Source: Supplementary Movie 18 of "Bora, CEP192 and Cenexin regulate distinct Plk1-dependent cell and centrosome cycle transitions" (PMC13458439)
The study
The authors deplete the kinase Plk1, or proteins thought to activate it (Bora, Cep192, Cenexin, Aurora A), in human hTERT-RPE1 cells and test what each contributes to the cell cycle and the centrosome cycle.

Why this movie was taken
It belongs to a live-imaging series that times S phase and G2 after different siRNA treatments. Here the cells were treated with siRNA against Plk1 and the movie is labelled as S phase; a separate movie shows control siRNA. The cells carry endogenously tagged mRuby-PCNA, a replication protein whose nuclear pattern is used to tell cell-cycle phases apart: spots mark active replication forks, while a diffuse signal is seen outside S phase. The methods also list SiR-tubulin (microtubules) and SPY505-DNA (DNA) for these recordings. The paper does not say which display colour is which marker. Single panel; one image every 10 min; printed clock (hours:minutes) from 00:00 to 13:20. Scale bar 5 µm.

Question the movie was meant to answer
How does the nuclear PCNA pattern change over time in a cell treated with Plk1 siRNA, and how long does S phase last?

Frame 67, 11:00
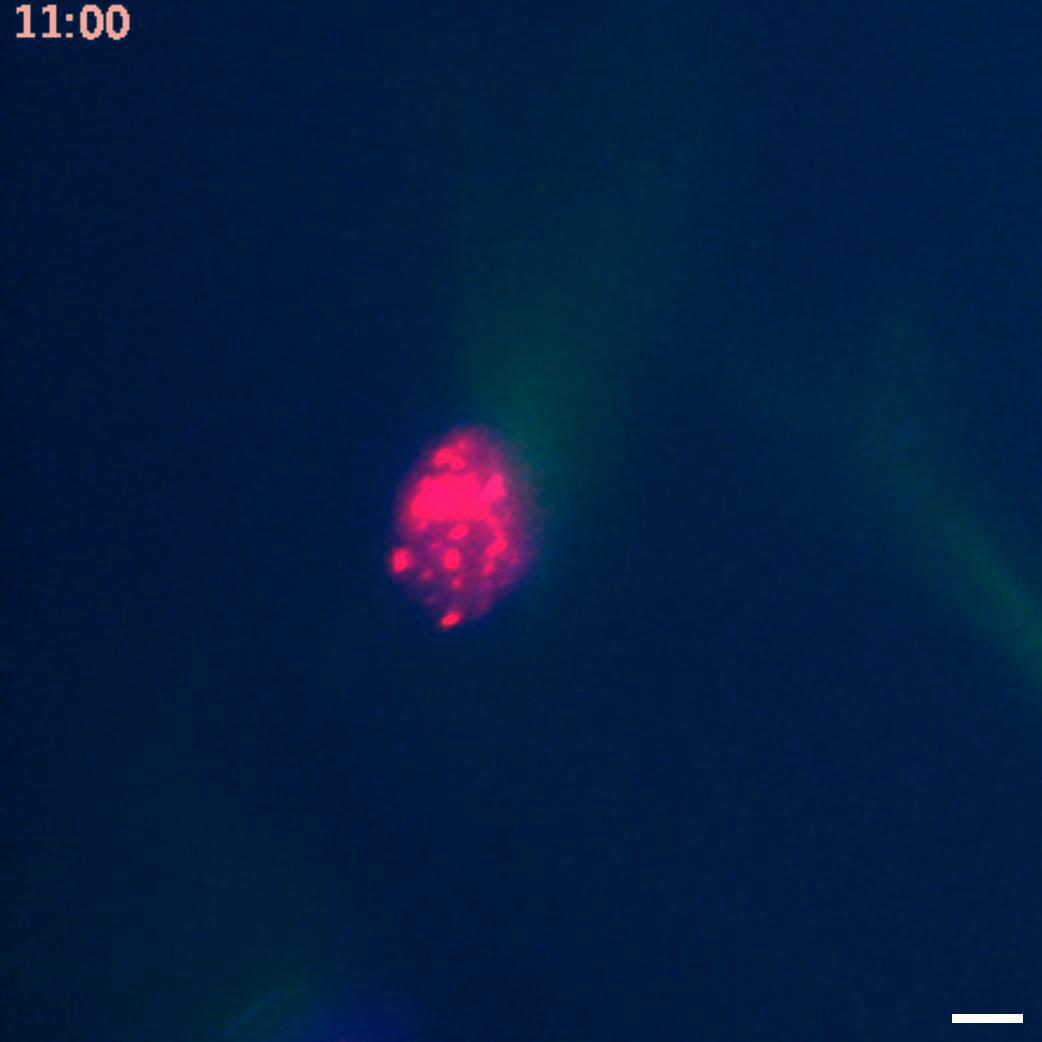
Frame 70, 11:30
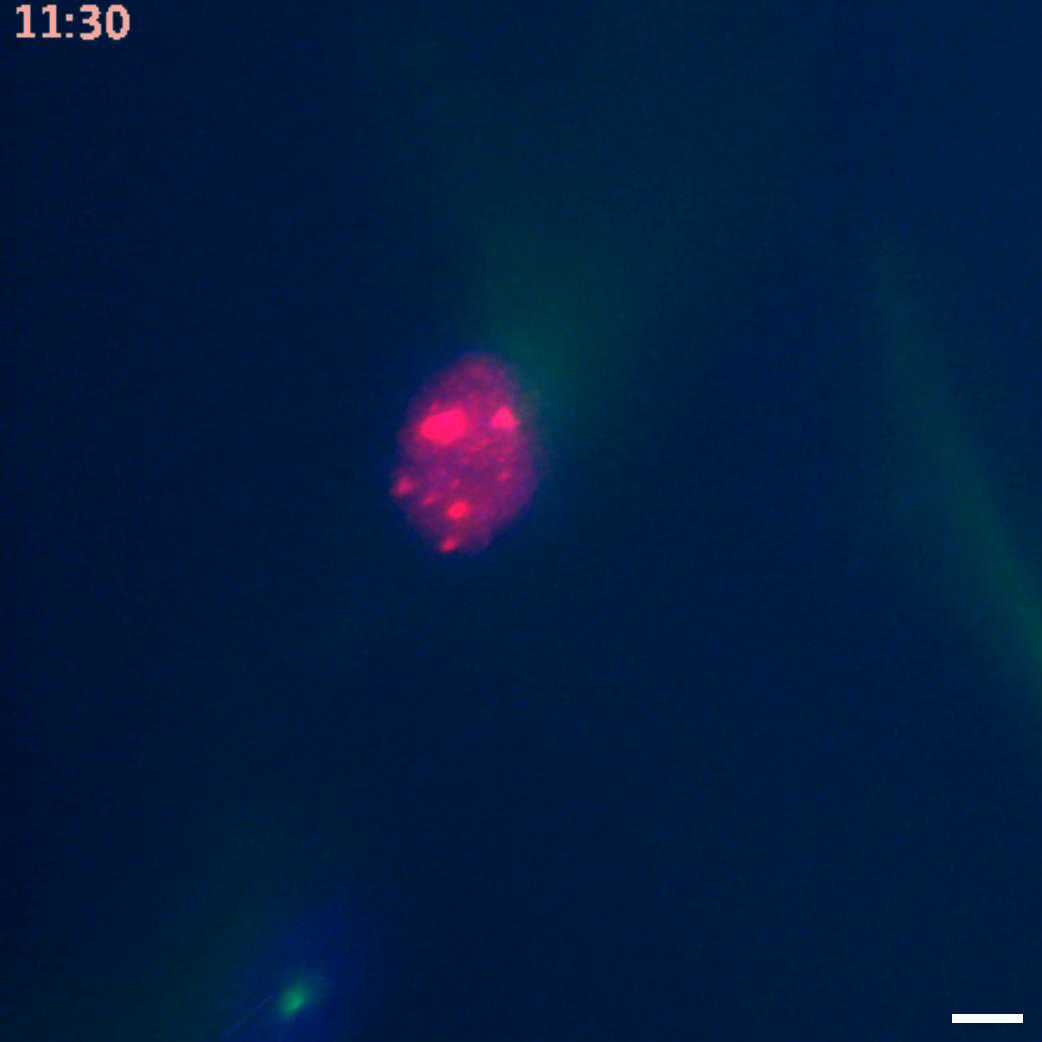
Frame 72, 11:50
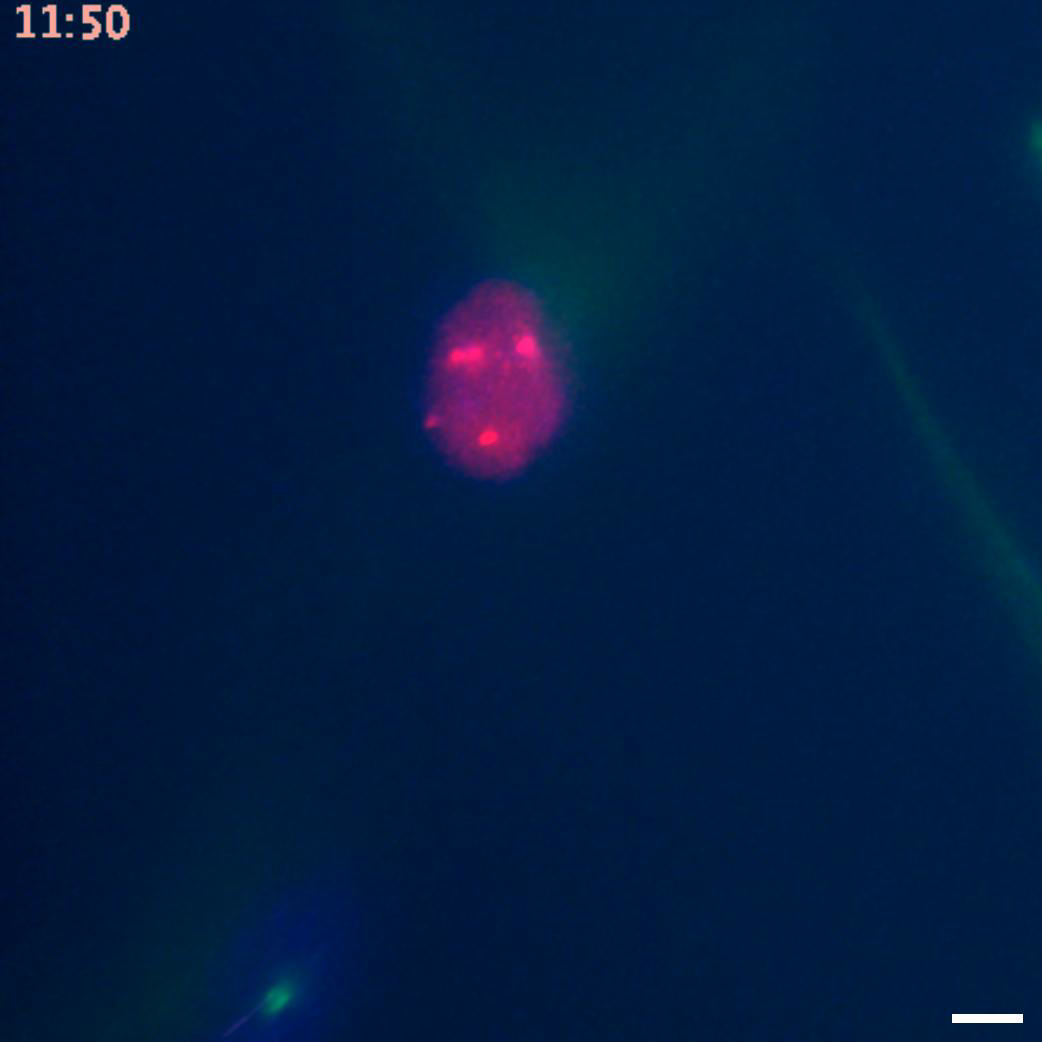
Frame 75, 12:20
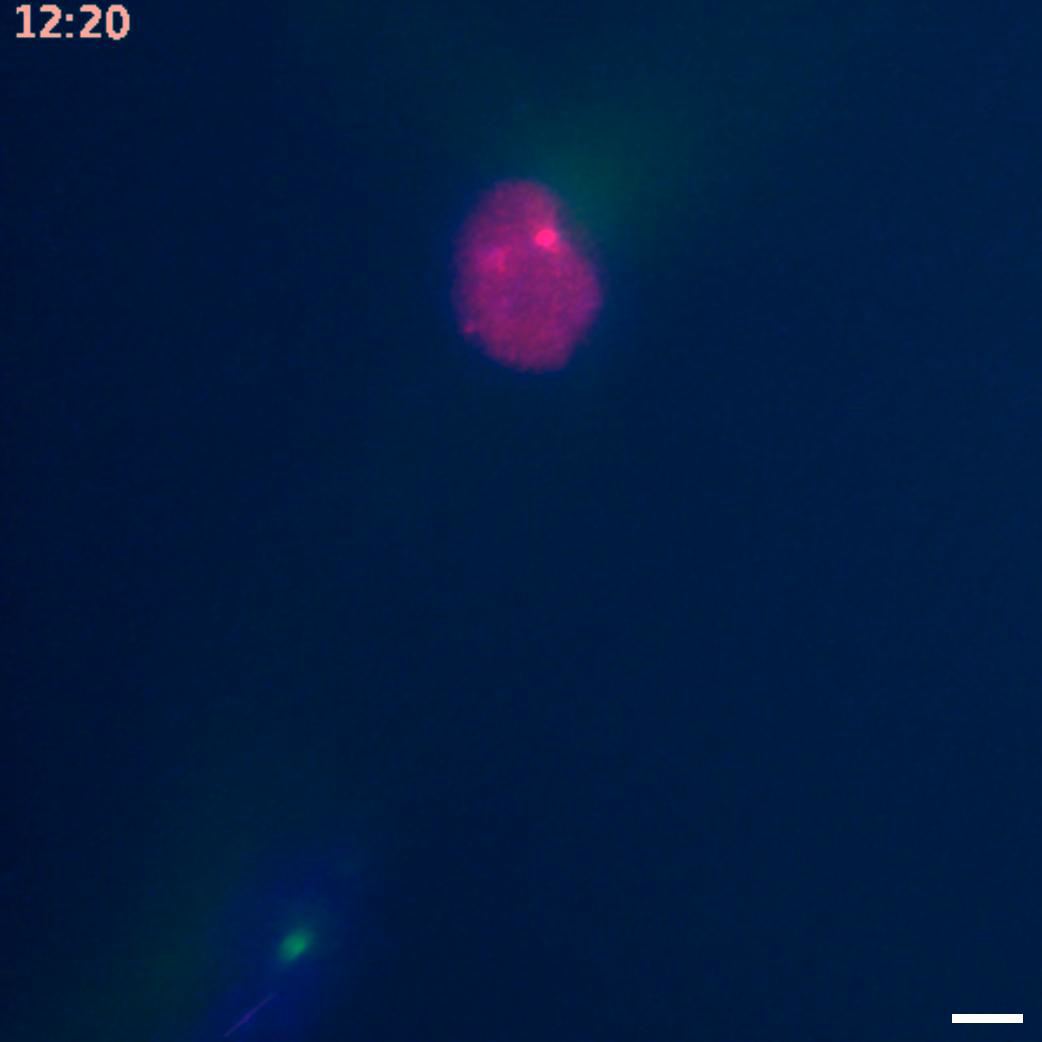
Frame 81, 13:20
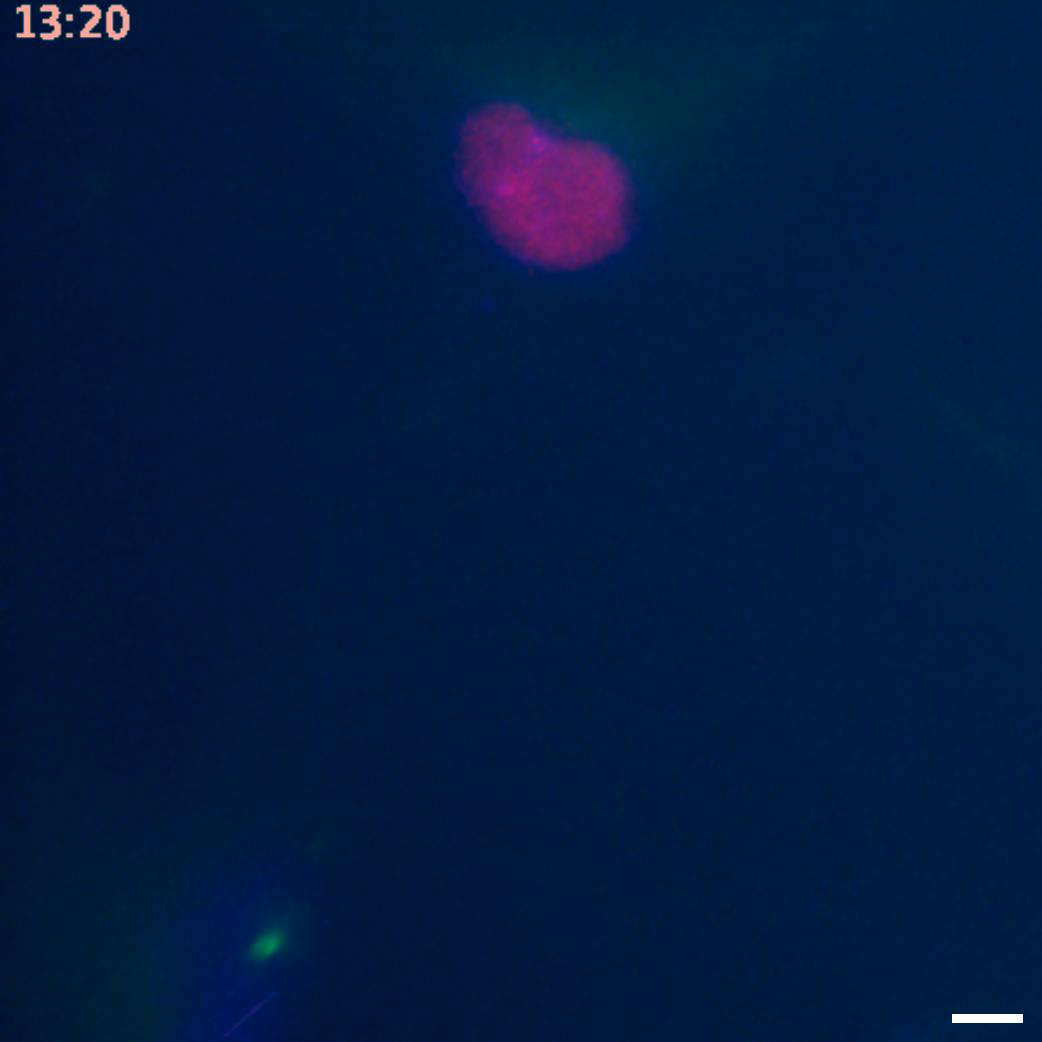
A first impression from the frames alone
The last replication sites finish one after another over more than two hours. Frames: about 15-20 sites remain at frame 67, 6-10 at frame 70, four at frame 72, one strong focus at frame 75, and a trace at frames 79-80. The notes record faster clearing (about 40 min to 1 h) in two control cells. Inference: with Plk1 reduced, the final domains may start later, have fewer origins, or keep clamps longer. Because completion of replication is linked to Plk1 and CDK1 activation, a slow tail under Plk1 siRNA would be informative about whether Plk1 also acts back on late replication. Cell-to-cell variation and phototoxicity are ordinary alternatives.

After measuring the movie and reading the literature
Slow final stretch of DNA copying, Plk1 siRNA
In the one cell examined after siRNA against the kinase Plk1, the last visible DNA-copying sites took about two hours to disappear, against half an hour to an hour in four comparison cells; most of this fits a general slowing of DNA copying that is already reported, and the rest is one lingering spot whose cause is untested.

The cause of this slow ending is untested: there is 1 siPlk1 cell, and no second such cell, rescue, acute inhibition or measured slow-S control could be run.

What is seen is clear. When a cell finishes copying its DNA, PCNA leaves the last replication sites and the nucleus turns even. Here the sites go out one at a time: a crowded, partly saturated pattern at 11:00, about eight sites at 11:30, four at 11:50-12:00, mainly one by 12:20, a fading spot until about 13:10. The first reader described it well.

With one script at matched scale and blur, the time from ten or more strong foci to none was 130 min, longer than in 4 of 4 comparison cells: 30 and 60 min in two controls, 30 with siBora, 40 with siCenexin. Sharpness is stable through the tail and no frames repeat. The final trace lies at a nuclear fold and may be partly dense chromatin.

Much of the tail fits general slowing. The clip lasts 13:20 against 4:30 for control Movie 7. Time down to one strong focus is 0.09 of the clip, inside the 0.07-0.11 of three other whole clips. The remaining hour is essentially one spot, with weaker patches at a lower threshold.

Some results go against that reading. To full disappearance the tail takes a larger share of S phase than in 3 of 3 cells under all six threshold settings. A siAurora-A cell in Fig. 5A, with an 11-hour S phase, clears within an hour, so slow S phase does not require a slow ending; because Aurora A is proposed to activate Plk1 in S phase, that cell speaks against a Plk1-specific tail as well. One control took 50 min from five foci to none, against 70 here, and a cyclin A2-depleted cell in Fig. 3D keeps a single focus for at least 100 min. Ordinary variation in one late domain is thus a serious rival.

The source paper shows this same cell in Fig. 3B and plots longer S phase for 62 siPlk1 cells, relating slow S phase to reduced origin firing. I found no timing of the last foci there. A review states that long-term Plk1 knockdown slows S phase. What is left as new is a tail measured in one cell.

I favour general slowing plus a variable last domain, at about 60%. A late-specific Plk1 role stays possible, at 8%. The deciding test is Plk1 inhibitor added in late S phase, scoring tail length relative to mid-S length in many cells.

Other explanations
1. Chance variation in one slow heterochromatic domain is the main cause (27%). For: with strong foci, 60 of the 130 min is one spot; control B takes 50 min from 5 foci to none against 70 here; Fig. 3D siCyclin A2 keeps one focus from 00:00 to at least 01:40 (1 cell, stills), and the fast siAurora-A cell shows slow-S cells differ. Against: every stage of this cell is slow; no comparison cell followed here kept one strong focus for more than about 20 min.
2. A specific late role of Plk1, through late origins or PCNA retention (8%). For: the disproportion above. Against: 1 cell, no rescue or acute inhibition; the fast siAurora-A cell, expected to have low S-phase Plk1 activity on the paper's model, argues against it (1 cell).
3. Phototoxicity or dye stress (about 3%): the Methods give the same settings for these recordings; not testable on one cell.
4. Focus, bleaching or saturation artefact (<2%) as cause of the sequence: checks speak against it, though f79-81 may be chromatin folding.

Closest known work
Nearest, opened: PMC13458439 (source). Same cell, probe and slow S phase. What is left: the timing of the final foci in one cell.
PMC3359159 (review, opened): long-term Plk1 knockdown 'does lead to slow S-phase progression' (citing Lei and Erikson 2008, not opened) and Plk1 depletion gives pre-RC defects and reduced replication (Yim and Erikson, not opened). Same slowing; no late-focus timing in the passages read.
PMC3447815 (opened, passages): live PCNA imaging dividing S phase into early, mid and late; focus intensity generally falls over time, without movement. Same readout; no Plk1.
PMC6039720 (abstract only): replication restrains CDK1 and PLK1 activation, the reverse direction.
PMC12630137 (start of abstract only): PLK1 phosphorylates HBO1 in origin firing.
PMC3089618 (abstract only): Tim links replication termination to Plk1.

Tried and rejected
Raw counts without a common blur: 25 false foci at diffuse f81; replaced by blurred counts, which read 0 strong foci in the diffuse comparison nuclei but still 1 at f81 of the main movie.
Excess-intensity fraction: unreliable at f58-67 through saturation.
Scoring siCep192 Movie 12: 6 px/um, clipped nuclei, loose specks.
My earlier statement that the disproportion depends on threshold: only its size does; its direction is the same in every setting.
Focus loss, duplicated frames, scale mismatch: not supported.

